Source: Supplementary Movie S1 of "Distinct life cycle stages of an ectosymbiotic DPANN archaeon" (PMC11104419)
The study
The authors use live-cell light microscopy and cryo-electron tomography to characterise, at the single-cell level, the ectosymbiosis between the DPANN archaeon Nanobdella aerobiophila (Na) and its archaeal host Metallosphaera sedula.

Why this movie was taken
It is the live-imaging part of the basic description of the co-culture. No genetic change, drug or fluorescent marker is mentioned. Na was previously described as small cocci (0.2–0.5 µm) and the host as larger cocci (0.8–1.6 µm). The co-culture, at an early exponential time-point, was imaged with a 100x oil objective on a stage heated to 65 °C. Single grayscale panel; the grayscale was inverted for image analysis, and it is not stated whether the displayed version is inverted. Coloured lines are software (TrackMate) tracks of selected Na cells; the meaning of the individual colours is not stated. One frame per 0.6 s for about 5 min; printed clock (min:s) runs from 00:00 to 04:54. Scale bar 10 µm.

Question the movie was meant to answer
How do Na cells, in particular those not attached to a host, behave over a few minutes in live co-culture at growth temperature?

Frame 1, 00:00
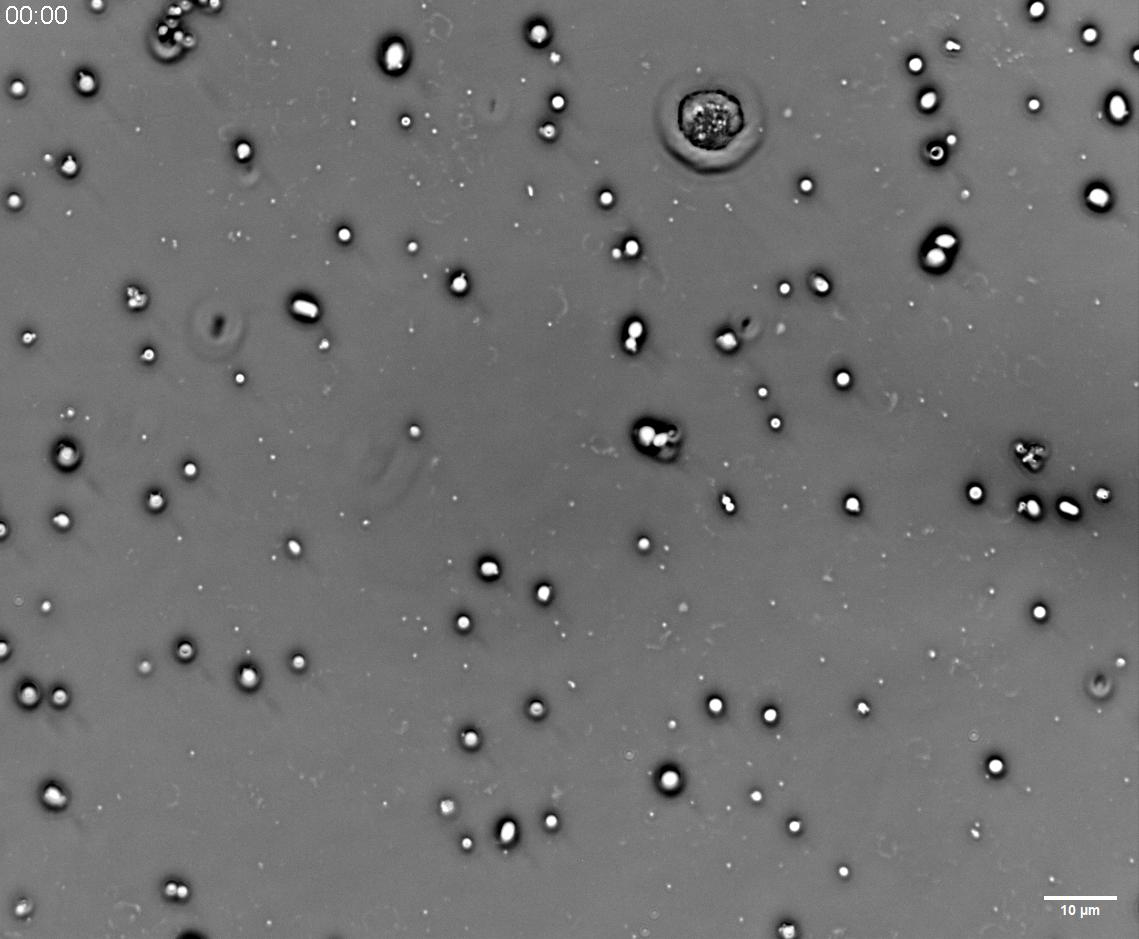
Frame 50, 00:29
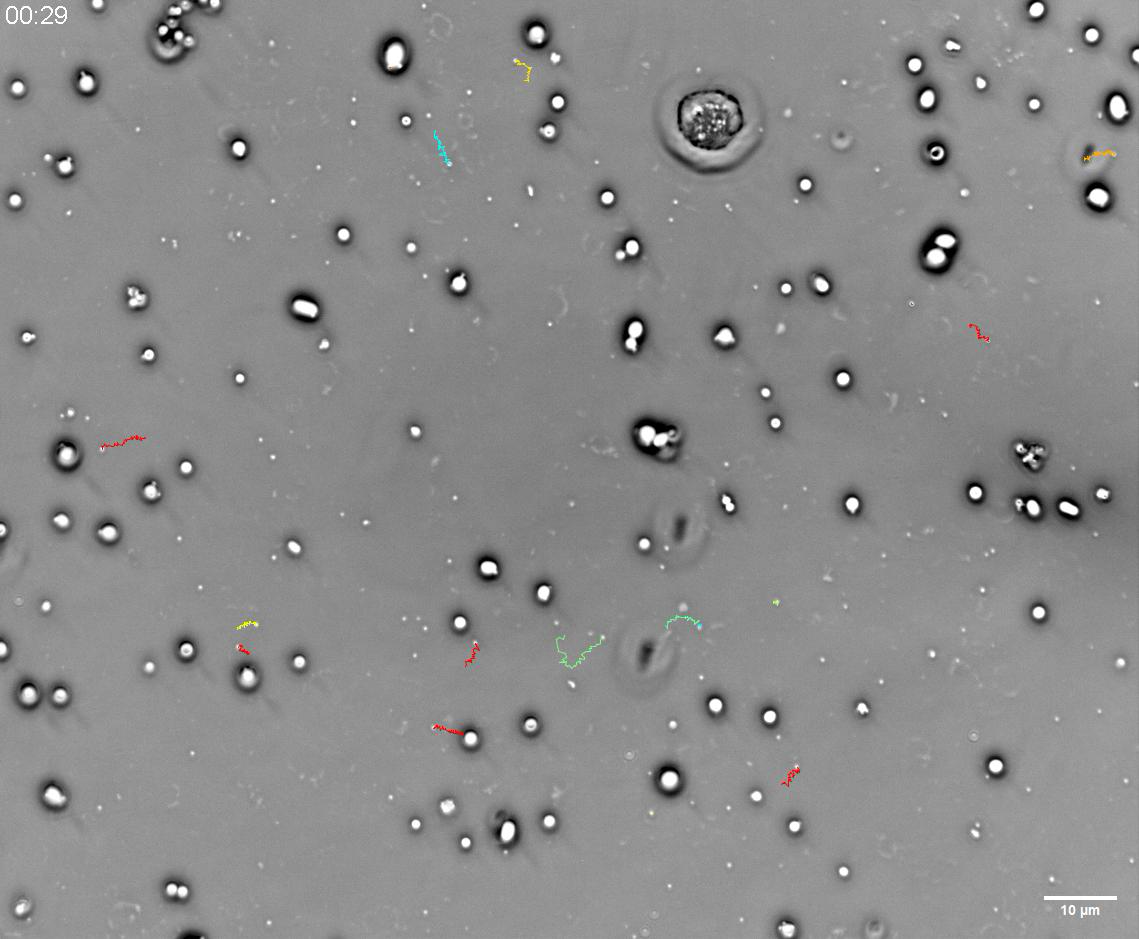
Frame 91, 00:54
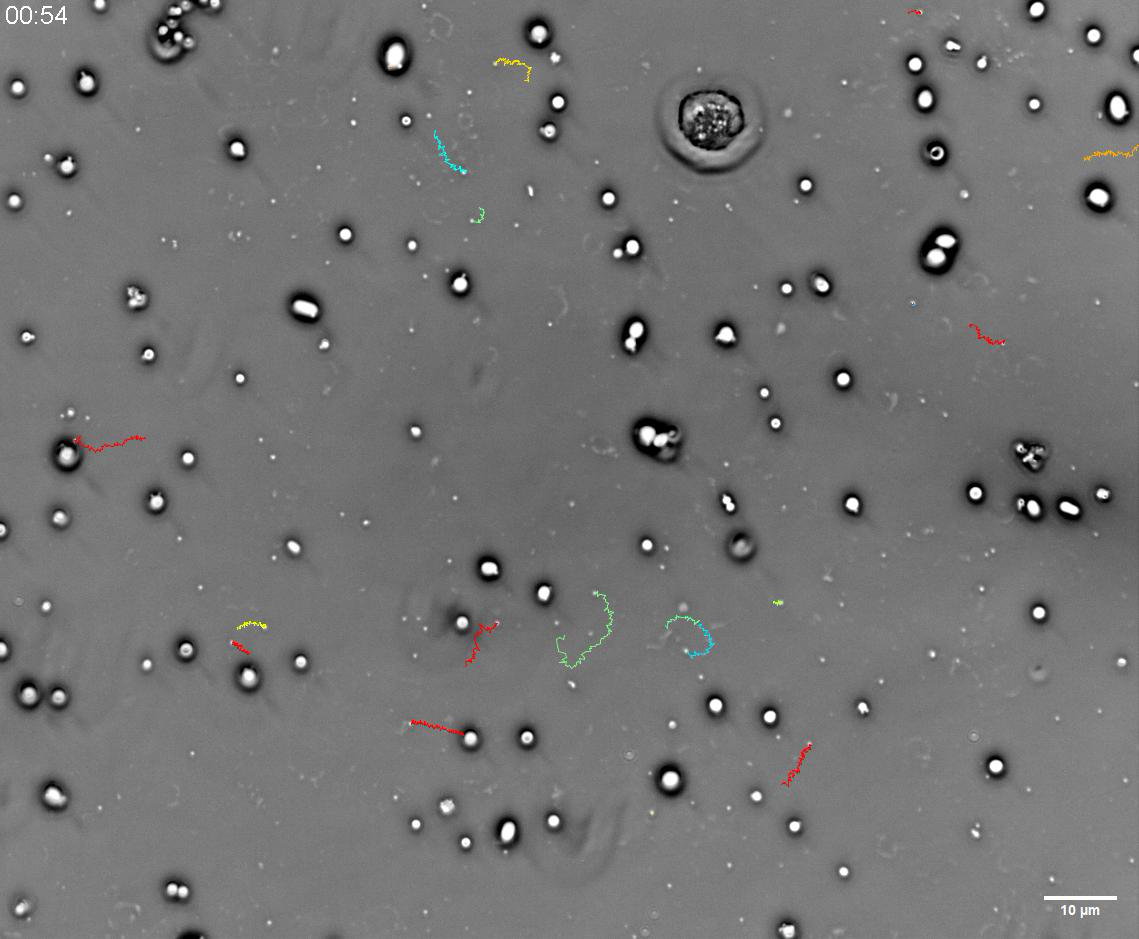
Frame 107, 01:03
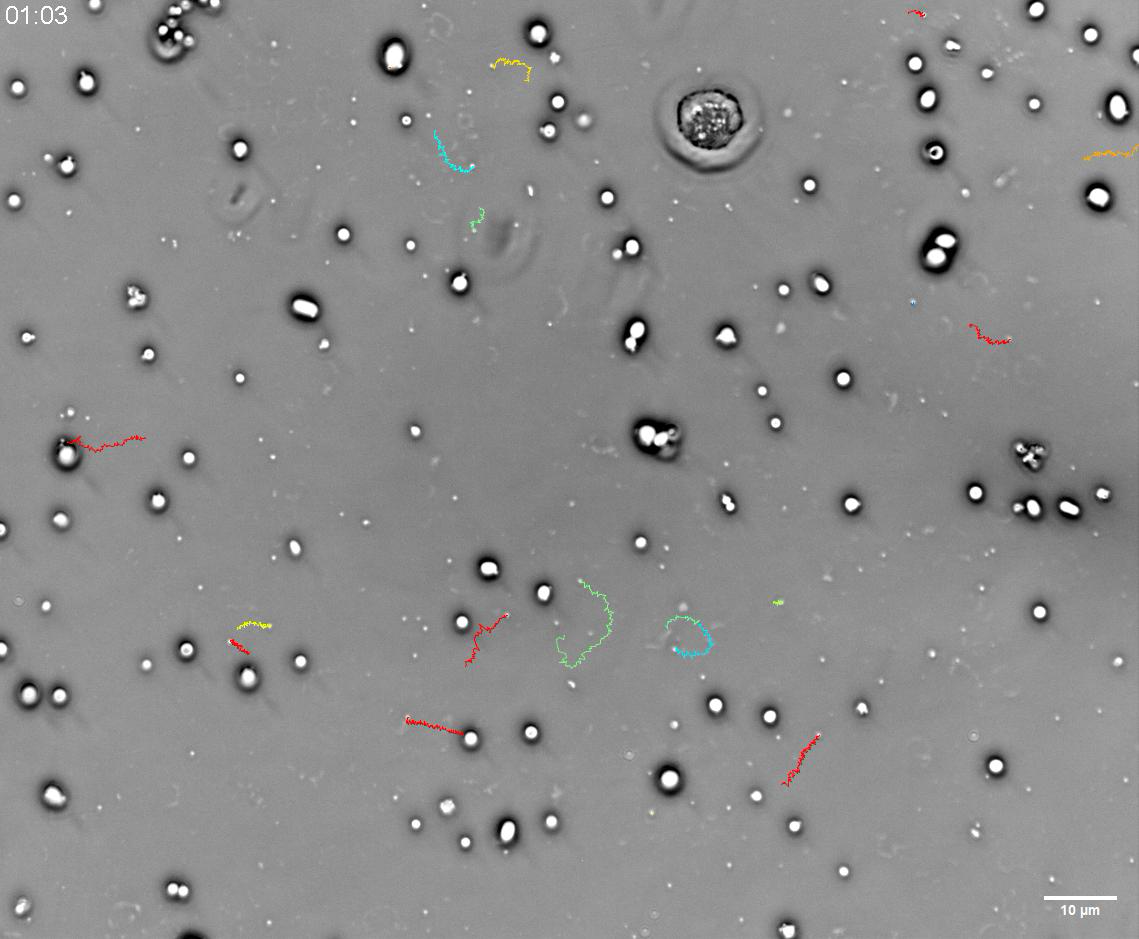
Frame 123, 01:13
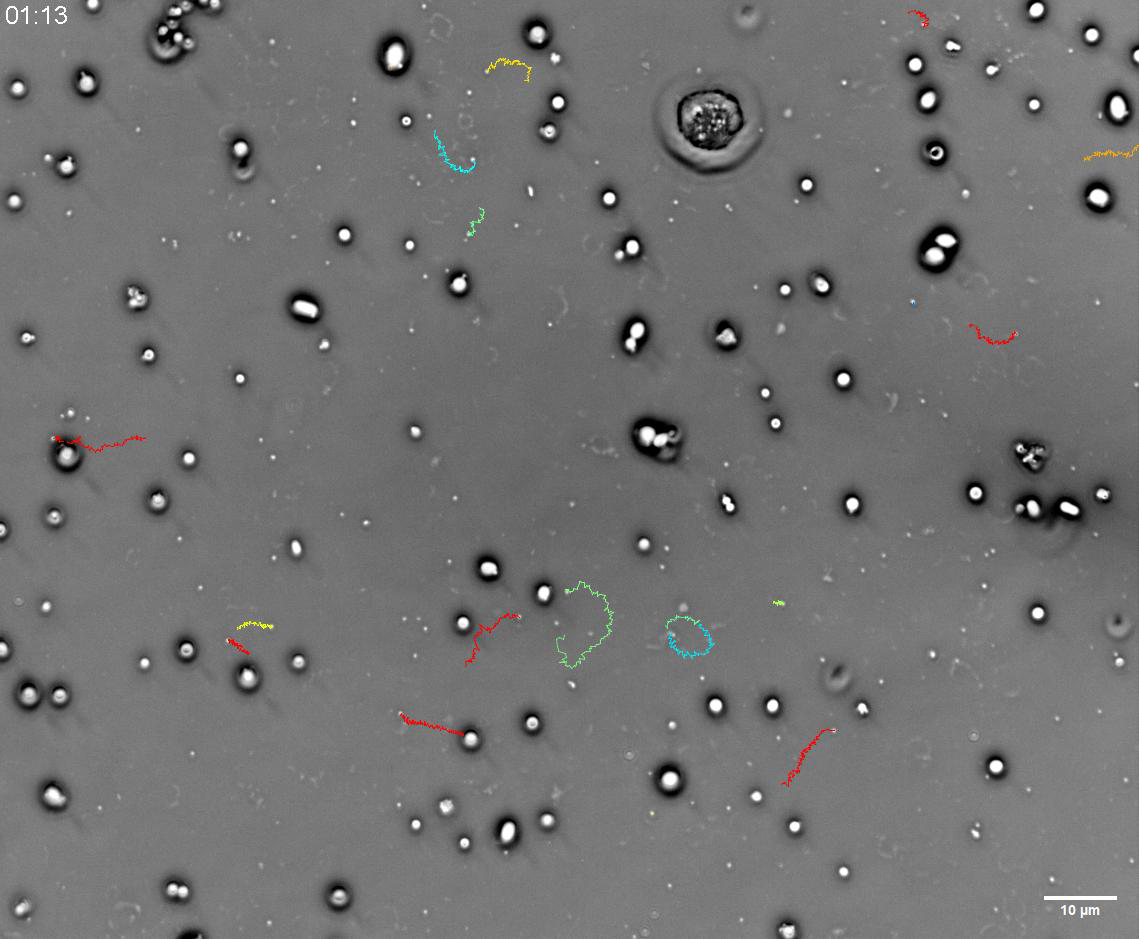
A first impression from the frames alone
Individual Na cells switch between looping and running and curl in both senses. The long circler makes repeated laps, breaks out around 03:26, then bends back into a larger loop. The tight circler breaks out by 04:47. The fast cell keeps one sense for minutes and then runs outward. Swimming near a surface under hydrodynamic torque usually gives one handedness for a given motor direction, so both senses argue for variable anchoring, motor reversal or different filaments. Such long smooth travel also differs from the short saltatory walk reported for twitching Sulfolobus.

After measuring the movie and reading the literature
Tiny symbiont archaea loop in opposite directions
In one movie, four tiny host-dependent archaea away from their hosts moved in repeated loops, three clockwise and one anticlockwise, and each tightened, widened or left its loop without clearly reversing its turning direction.

The tests that would settle the cause, killed or filament-blocked cells and labelled filaments, are absent, and there is only one movie. What follows concerns 18 selected paths.

Four of these 18 cells loop through more than one full turn: three clockwise (2.6, 1.8 and 1.6 turns) and one anticlockwise (4.8 turns). Opposite loops in one field, under half a pixel of drift and 78 stationary spots exclude flow and stage movement. The first reader was right that both senses occur, but the anticlockwise case rests mainly on one cell, and only three of the 18 paths are significant alone under the stricter test.

The reader was also right that cells pass between looping and running. The long circler opens to a nearly straight stretch and then loops again; the tight circler spirals down to 0.9 µm loops and leaves; the fast cell runs outward in the last 15 seconds. What was not found is a clear change of sense within a looper: 0 of 4, with counter-turns of 11° or less, although the fast cell's final stretch may bend slightly the other way. Weakly curved paths do bend back, by up to 138°. Even so, the first-half curvature predicts the second in sign in 17 of 18 paths, and in 13 of 14 without the loopers, which suggests a lasting bias too weak to prove cell by cell.

The cause is not shown. Steps between frames are smaller than expected for a bare free cell, and the cells wobble about 20 times more than stuck spots, which fits a loose hold on the glass. A filament of 5-10 µm would narrow that gap and could steady the heading, so swimming close to the glass remains possible. Both senses need nothing exotic: in H. pylori, the nearest known case opened, pushers and pullers circle oppositely. Pilus contact is known to tighten loops in Vibrio cholerae. The contrast with the saltatory, undirected walk of Sulfolobus holds for the four loopers, not clearly for the other 14.

The source paper draws these loops in Fig. 1A and reports slow 'swimming', but says nothing about loops or sense; its Graphical Abstract and Supplementary Figure 1 add nothing on this. Its 0.37 µm/s may include wobble, since my raw and smoothed means are 0.46 and 0.16. What remains new is mixed-sense looping in a DPANN archaeon without a seen reversal: a new case of a known kind.

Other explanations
1. Near-wall swimming with motor direction setting the sense, as in H. pylori. For: gives both senses; the sense would persist if motors rarely switch; a long filament could hold the heading. Against: speed 0.07-0.43 µm/s, small steps, and 0 of 4 loopers reversing. About 35%, and compatible with partial anchoring.

2. Pilus twitching. For: glass-adhered Sulfolobus moves 5.7 µm in 5 min, similar scale; a second filament type exists in Na. Against: that movement is a saltatory, poorly directed walk, while the four loopers hold a sense for 1.5-4.8 turns. The other 14 paths do not exclude it. I did not compute the same persistence ratio. About 20%.

3. Persistent wandering without a lasting bias. For: 15 of 18 paths are not significant alone with 6 µm blocks; with 10 µm blocks the best three are only p = 0.009-0.025. Against: 17 of 18 same sign in both halves, 13 of 14 without the loopers. About 10% for the loopers.

4. Drift, flow, identity swaps or overlay artefact. Against: checks show a spot at the line head throughout, and opposite loops coexist. About 2%.

5. Passive bodies pulled by host threads. No labels, so not excluded. About 5%.

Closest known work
NEAREST: PMC7834020 (opened at passages): H. pylori near glass circles clockwise as pusher and anticlockwise as puller. Same: both senses in one population. Differs: bacterium, swimming, and the same cell changes sense on reversal. Left as new: mixed-sense looping in a DPANN archaeon, with no reversal in four loopers.
PMC4624765 (opened at passages): Vibrio cholerae orbiting against roaming, set by pilus-surface contact. Same: tight repeated loops and looser paths. Differs: flagellated bacterium, mutants tested.
PMC11178785 (opened at passages): Sulfolobus twitching, saltatory random walk, 5.7 µm per 5 min; the passages read mention no circling.
PMC8383144 (opened at passages): saltatory surface motility of Sulfolobus; no circling in the passages read.
PMC12206443 (opened at passages): Saccharibacteria twitching at ≈0.22 µm/s on agar, stochastic; similar speed, a bacterium.
PMC12423643 (opened at passages): slow swimming archaea show essentially no added curvature near a wall.
PMC4438609 (abstract only): simulated E. coli circling sense depends on surface slip.
PMC11329633 (abstract only): another DPANN-host pair by cryo-tomography; abstract does not mention motility.

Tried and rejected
Nearest-neighbour linking failed because the overlay hides spots, seeded linking failed for several cells; waypoint-guided paths replaced them, so the paths are not wholly independent of the authors' tracks. Automatic speed of drifting hosts failed. My earlier claim that Brownian motion argues strongly against free swimming was weakened after adding long-filament drag. My earlier correction of 'runs outward' for the fast cell was wrong and is withdrawn. Searches for DPANN, archaeal and episymbiont circling found no match. True motor direction cannot be inferred because image orientation is unstated; speed by sense was not testable with one clear anticlockwise cell.

